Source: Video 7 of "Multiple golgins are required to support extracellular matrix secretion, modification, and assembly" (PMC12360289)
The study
The authors use CRISPR to knock out one of two Golgi organizing proteins, GMAP210 or Golgin-160, in human retinal pigment epithelial cells (hTERT-RPE1), and examine Golgi structure and the transport, modification and assembly of secreted matrix proteins.

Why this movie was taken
It is the wild-type control for a cargo transport (RUSH) assay. The cell stably expresses the matrix protein SPARC tagged with streptavidin-binding protein and mScarlet-i (magenta). An unlabeled streptavidin hook holds this cargo in the ER until added biotin releases it. Mannosidase II-BFP (green) marks the Golgi. Single-plane spinning disk confocal images, one panel, taken every 500 ms. The clock at top left (mm:ss) gives time after biotin addition; the movie starts at 05:00 and the last usable frame reads 44:56. Scale bar 10 µm.

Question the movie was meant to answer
In a wild-type cell, where is SPARC at each time after biotin addition, and how does its distribution relate to the Golgi marker?

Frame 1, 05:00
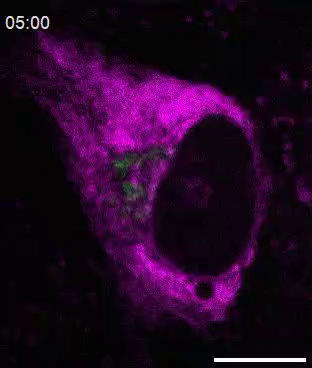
This retinal pigment epithelial cell is a secretory pathway about to be followed with a single synchronized wave of cargo. SPARC, a soluble collagen-binding glycoprotein, is made in the ER and normally leaves in COPII carriers at ER exit sites. It then passes through the Golgi stacks, where its glycans are processed, and is sent to the cell surface in post-Golgi carriers. Here the streptavidin hook has held SPARC in the ER. Biotin outcompetes the SBP tag for streptavidin and frees it, so the movie tests when cargo reaches, fills and leaves a normal Golgi marked by mannosidase II, a cisternal glycan-processing enzyme.

Five minutes after biotin, most SPARC is still in the ER. It spreads through the cytoplasm as a dense, finely textured network and outlines the nucleus, as expected because the nuclear envelope is continuous with the ER, while the nuclear interior is nearly empty. Mannosidase II lies in a few ribbon-like pieces beside the nucleus. The gaps in the SPARC network match these pieces in shape but sit about 0.8 µm farther from the nucleus, most likely because the two channels are offset. With that allowed for, SPARC over the Golgi is only about 70% of the level just around it, and the spots of mixed signal at the Golgi's edges are better read as displaced marker overlapping ER than as first arrivals. Release may have begun, but bulk delivery to the Golgi is not yet visible.

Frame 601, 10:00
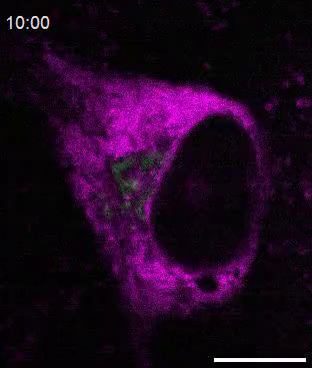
SPARC is still in the ER ten minutes after biotin, so this cell is in a lag before bulk export. The cargo keeps its network through the cytoplasm and around the nuclear envelope, and the Golgi beside the nucleus remains a cargo-poor gap, with SPARC still at about 70% of the surrounding level once the channel offset is allowed for. The mixed spots at the Golgi have not grown into a filling compartment, as expected if they are ER overlapping displaced marker.

The delay could arise at several steps: biotin must enter the cell, SPARC must come off the hook, diffuse to ER exit sites and be packaged. Biotin entry cannot be taken for granted, because in HeLa cells slow uptake made the start of RUSH release vary widely between cells (PMC12708715). Any early export is too small to stand out against so full an ER.

The Golgi elements shift and reshape slightly but stay together as a juxtanuclear cluster. The ER signal has thinned in the cell's tapering extension and looks patchier, more likely through ER movement or a change in cell shape or focus than cargo export, since the Golgi shows no matching gain.

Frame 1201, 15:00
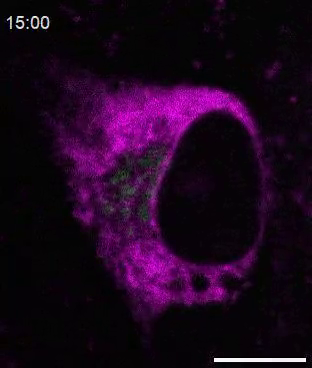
SPARC is still overwhelmingly in the ER at fifteen minutes, so the lag before bulk export continues. The nuclear envelope and the dense ER on either side of the Golgi remain full of cargo, while the mannosidase II elements still sit in a cargo-poor gap whose depth has barely changed since 05:00. No bright SPARC compartment builds up there, even briefly, so any cargo entering the Golgi is too little to see, or leaves as fast as it arrives. The first is likelier, because the ER is not clearly emptying. Some RUSH cargoes are faster: collagen X in HeLa cells reached the Golgi within 10 min of biotin (PMC6605799). Biotin entry, hook release or packaging at ER exit sites is probably still limiting here.

The Golgi changes from a few ribbon-like pieces to more scattered short elements within the same juxtanuclear area. In a single optical plane, this probably reflects a connected ribbon shifting through focus rather than true fragmentation. ER signal thins further in the tapering extension, again without a Golgi gain, which fits local ER or cell-shape change better than export.

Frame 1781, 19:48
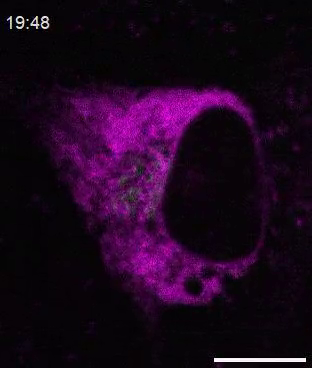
SPARC has begun to enter the Golgi, so the lag is ending by nearly twenty minutes although most cargo is still in the ER. The cargo-poor gap starts to fill soon after 15:30 and becomes shallower minute by minute. Allowing for the channel offset, SPARC on the mannosidase II elements rises from about 75% of the signal just around them to equal it near 18 minutes and exceed it by about 20% at 19:48. ER sliding into the optical plane could explain the early shallowing alone, because the nucleus and Golgi pieces also change outline. It explains the end of the interval less well: from about 19:00 the SPARC signal itself begins to take on the pattern of the Golgi elements. This is the first loading of the cisternae.

The loading is still modest. The densest ER, above the Golgi, remains brighter than any Golgi element, and the nuclear envelope stays labelled. The ER below the nucleus looks slightly dimmer and more granular, which fits export but could also come from cell-shape change. Mannosidase II stays juxtanuclear, in small, shifting pieces.

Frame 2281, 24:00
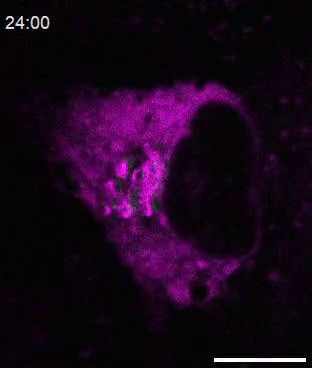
SPARC is now filling the Golgi in bulk, building on the slow entry that began at about sixteen minutes. Short cargo-rich elements emerge in the Golgi area from about 20:30. By 22:00 several stand out from the ER, and by 23:20 they form bright, thick segments beside the nucleus. Over this interval SPARC on the mannosidase II elements climbs from about 1.2 to about twice the signal around them.

Arrival now outpaces departure, so cargo concentrates in the cisternae. The ER below the nucleus and the far nuclear envelope dim as the Golgi fills, as export predicts, although focus or cell shape may contribute. Much SPARC is still in the ER.

The bright SPARC segments appear to lie against mannosidase II rather than on it, but the displacement is the same 0.8 µm in the same direction for the bar and the outer elements, and equals the offset seen before any cargo arrived. With it removed, the two patterns largely coincide. SPARC is therefore loading the mannosidase II-bearing Golgi elements themselves; which cisternae within a stack it occupies is below this resolution. No clear stream of post-Golgi carriers is visible yet.

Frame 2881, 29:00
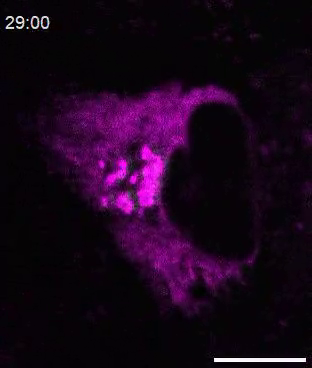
SPARC keeps accumulating in the Golgi, so delivery from the ER still exceeds departure. The elements that began filling by 24:00 brighten while keeping roughly the same arrangement, and the cargo-rich area grows from about 8 to 14 µm². The long one against the nucleus goes from mottled to an almost continuous, cargo-packed bar by about 27:20, and the separate pieces farther out become sharply defined. This looks like existing cisternae loading rather than new compartments forming.

The ER is the likely source: its signal falls gradually above the Golgi as well as below the nucleus, where the remaining network looks more open. That broader decline strengthens the case for export, although some bleaching is possible and much cargo remains in the ER.

Mannosidase II looks like thin rims beside the SPARC-rich elements, but this comes from the channel offset and the strong cargo signal; corrected, the marker follows the bar and the outer elements. The match is closer than at 24:00, as expected if one set of Golgi elements is loading. A small cargo spot at the Golgi's outer edge persists for minutes nearby, more like a Golgi fragment or a slow intermediate than a departing carrier. Bulk exit is still not evident.

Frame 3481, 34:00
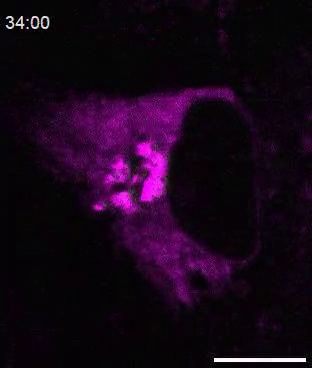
SPARC is now held at high level in the Golgi while the ER keeps losing it, so the pathway may be moving from net filling toward a balance of arrival and departure. The thick element against the nucleus stays packed throughout, but the cargo-rich area no longer clearly grows, even as ER signal falls modestly both above the Golgi and below the nucleus. Export could explain this mismatch, but so could bleaching, focus drift or further loading hidden because the brightest Golgi signal has reached the display ceiling.

The outer elements behave unequally. The upper one becomes mottled and briefly ring-like from about 30:40, then stays less solid, suggesting local remodelling, cargo loss or a tilt through the focal plane. A small spot at the lower outer edge brightens and shifts outward by roughly a micrometre over minutes, far slower than typical microtubule-driven carriers. It appears to carry mannosidase II signal as well, so it is probably a peripheral Golgi element. Mannosidase II remains faint but, with the channel offset allowed for, still follows the cargo-rich elements. The nuclear indentation beside the Golgi smooths out, so cell shape or focus is changing too. No clear carrier stream is visible.

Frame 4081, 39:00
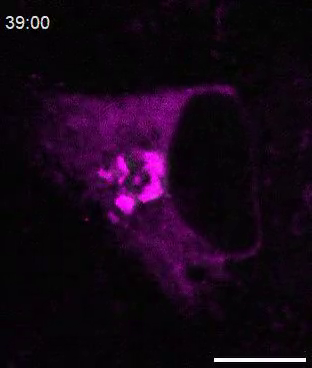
SPARC remains concentrated in the Golgi while the ER pool declines further, both above the Golgi and below the nucleus, so the pathway still looks close to a balance between arrival and departure. The Golgi does not gain area to match that decline; its cargo-rich area even slips slightly, from about 14–15 to 13 µm². Cargo leaving for the surface would explain this, but so would bleaching, focus drift or loading hidden by a saturated signal. Much SPARC is still in the ER.

The Golgi elements are mainly remodelling rather than emptying. The juxtanuclear bar loses its protruding upper end and curves around a cargo-poor core, while the lower outer element rounds into a compact mass. Mannosidase II seems to fill the core, but most of that signal belongs to the outer elements once the channel offset is removed, so the core is poor in Golgi membrane as well as cargo. The upper outer element regains sharp, cargo-rich segments, making lasting cargo loss there less likely.

The small peripheral spot drifts about 2 µm around the Golgi's edge, then dims, still beside the cluster. This fits a mobile Golgi element better than a departing carrier. An isolated speck outside is too brief to count as export.

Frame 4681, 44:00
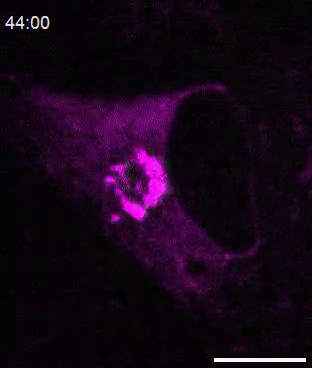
SPARC stays concentrated in the Golgi while the ER pool keeps shrinking slowly, so nearly 44 minutes after biotin this wild-type cell has still not cleared its cargo. ER signal falls modestly on both sides of the Golgi, while the far nuclear envelope, already dim, shows no further clear change. Continued export fits, but bleaching and cell-shape change also remain possible, as the ER-filled cytoplasm now extends farther into the tapering side.

The loaded Golgi reorganizes into a more continuous ring without gaining cargo-rich area. The juxtanuclear bar regains its protruding upper end by 40:40, and the compact lower element lengthens and closes up to the bar by 44:00, while the outer segments stay thin and changeable. Ribbon elements probably slide, link or tilt around the core, which may be the centrosomal region. Mannosidase II seen inside the core again falls mostly on the outer segments once the channel offset is allowed for.

The small peripheral spot that had dimmed brightens again and stays beside the cluster, strengthening its reading as a Golgi element. No carrier stream is resolved, so exit to the surface remains inferred.

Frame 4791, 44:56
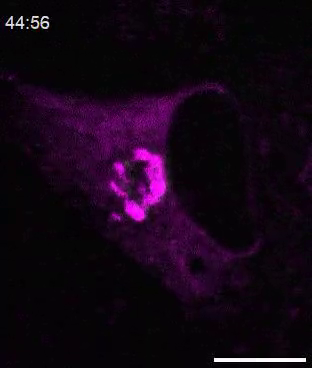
SPARC is still concentrated in the Golgi, with a dimmer ER pool remaining, as the movie ends. Over this last minute the cargo-rich Golgi area holds steady and the ER changes little, so there is no sign of an abrupt exit wave.

The Golgi ribbon keeps remodelling on a scale of seconds. From about 44:25 the upper end of the juxtanuclear bar bends over the core and the two outer segments reorient. The lower element keeps its contact with the bar, and the strand joining it to the outer segments thins and opens only in the last seconds. The ring therefore persists overall, while its individual links come and go, either by real movement or because the ribbon passes through one plane. The peripheral spot fluctuates in brightness but stays beside the cluster, so it has not left as a carrier.

Overall, this wild-type cell holds SPARC in the ER for about sixteen minutes, begins to load it into the Golgi by 18 to 20 minutes, and fills the mannosidase II-bearing elements over the next ten. It retains much of it there to the end; secretion itself is not resolved.

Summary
Biotin frees SPARC from its ER hook, after which it can enter COPII carriers, pass through the Golgi and be secreted. In this wild-type cell, SPARC fills the ER and nuclear envelope at 05:00 and is still there at 15:00, while the mannosidase II elements lie in a cargo-poor gap beside the nucleus. That gap begins to fill at about 16 minutes. SPARC on the Golgi elements equals the signal around them near 18 minutes, exceeds it by 19:48 and reaches about twice it by 24:00. By 29:00 the elements are densely loaded and the ER has dimmed, so delivery has exceeded departure. From about 34:00 to 44:56, the Golgi stays loaded and remodels, shifting between separate pieces and a ring, while ER signal declines slowly. Continued export probably contributes to that decline, but bleaching, focus and cell-shape changes cannot be excluded. A balance between arrival and departure is plausible, though the saturated Golgi signal may hide further loading. Secretion into the medium is not seen.

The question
The movie answers most of this. SPARC is in the ER and largely excluded from the Golgi at 05:00 and 15:00, entering it by 19:48, clearly accumulating at 22:00–24:00, and concentrated there at 29:00, 39:00 and 44:56, with a dimmer ER pool remaining. SPARC looks as if it lies beside mannosidase II, but the marker is displaced by a constant 0.8 µm or so toward the nucleus, for gaps before loading and for loaded elements afterwards, most likely a channel offset. With it removed, the ER gaps and then the SPARC-rich elements coincide with the marker, so SPARC loads the mannosidase II-bearing elements. One optical plane cannot say which cisternae hold it. When SPARC leaves the Golgi remains unanswered, because no carrier stream is resolved. This is one cell.

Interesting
1. SPARC waits about sixteen minutes before entering the Golgi, then leaves the ER slowly. In the same study's wild-type biglycan movie, Golgi loading also starts at roughly 16 to 17 minutes, but the ER is nearly empty by 30 minutes, whereas here much ER signal remains at 44. The shared lag may come from biotin uptake, which limits RUSH release in HeLa cells (PMC12708715); the slow clearance may reflect hook level, expression or SPARC packaging. The difference is clear between these two cells; its cause is not. Tests: use membrane-permeant biotin methyl ester, match hook and cargo levels, and image SEC31A with SPARC.

2. SPARC accumulates in place within the Golgi area, without resolved carriers converging from the periphery, although biglycan shows bright peripheral spots while it loads. Transfer from nearby exit sites could explain this; live imaging of procollagen likewise lacked obvious large carriers (discussed in PMC8524724). My confidence is low, because bright ER could hide small carriers. Test: fast volumetric imaging with COPII and ERGIC-53 markers, bleaching the juxtanuclear ER before loading.

3. Loaded elements repeatedly surround a core poor in SPARC and, after offset correction, in mannosidase II (39:00, 44:56). The ribbon may wrap around the centrosome. The arrangement is fairly clear; the centrosome is a guess. Tests: label pericentrin, collect z-stacks, and check whether brief nocodazole treatment disperses the ring.

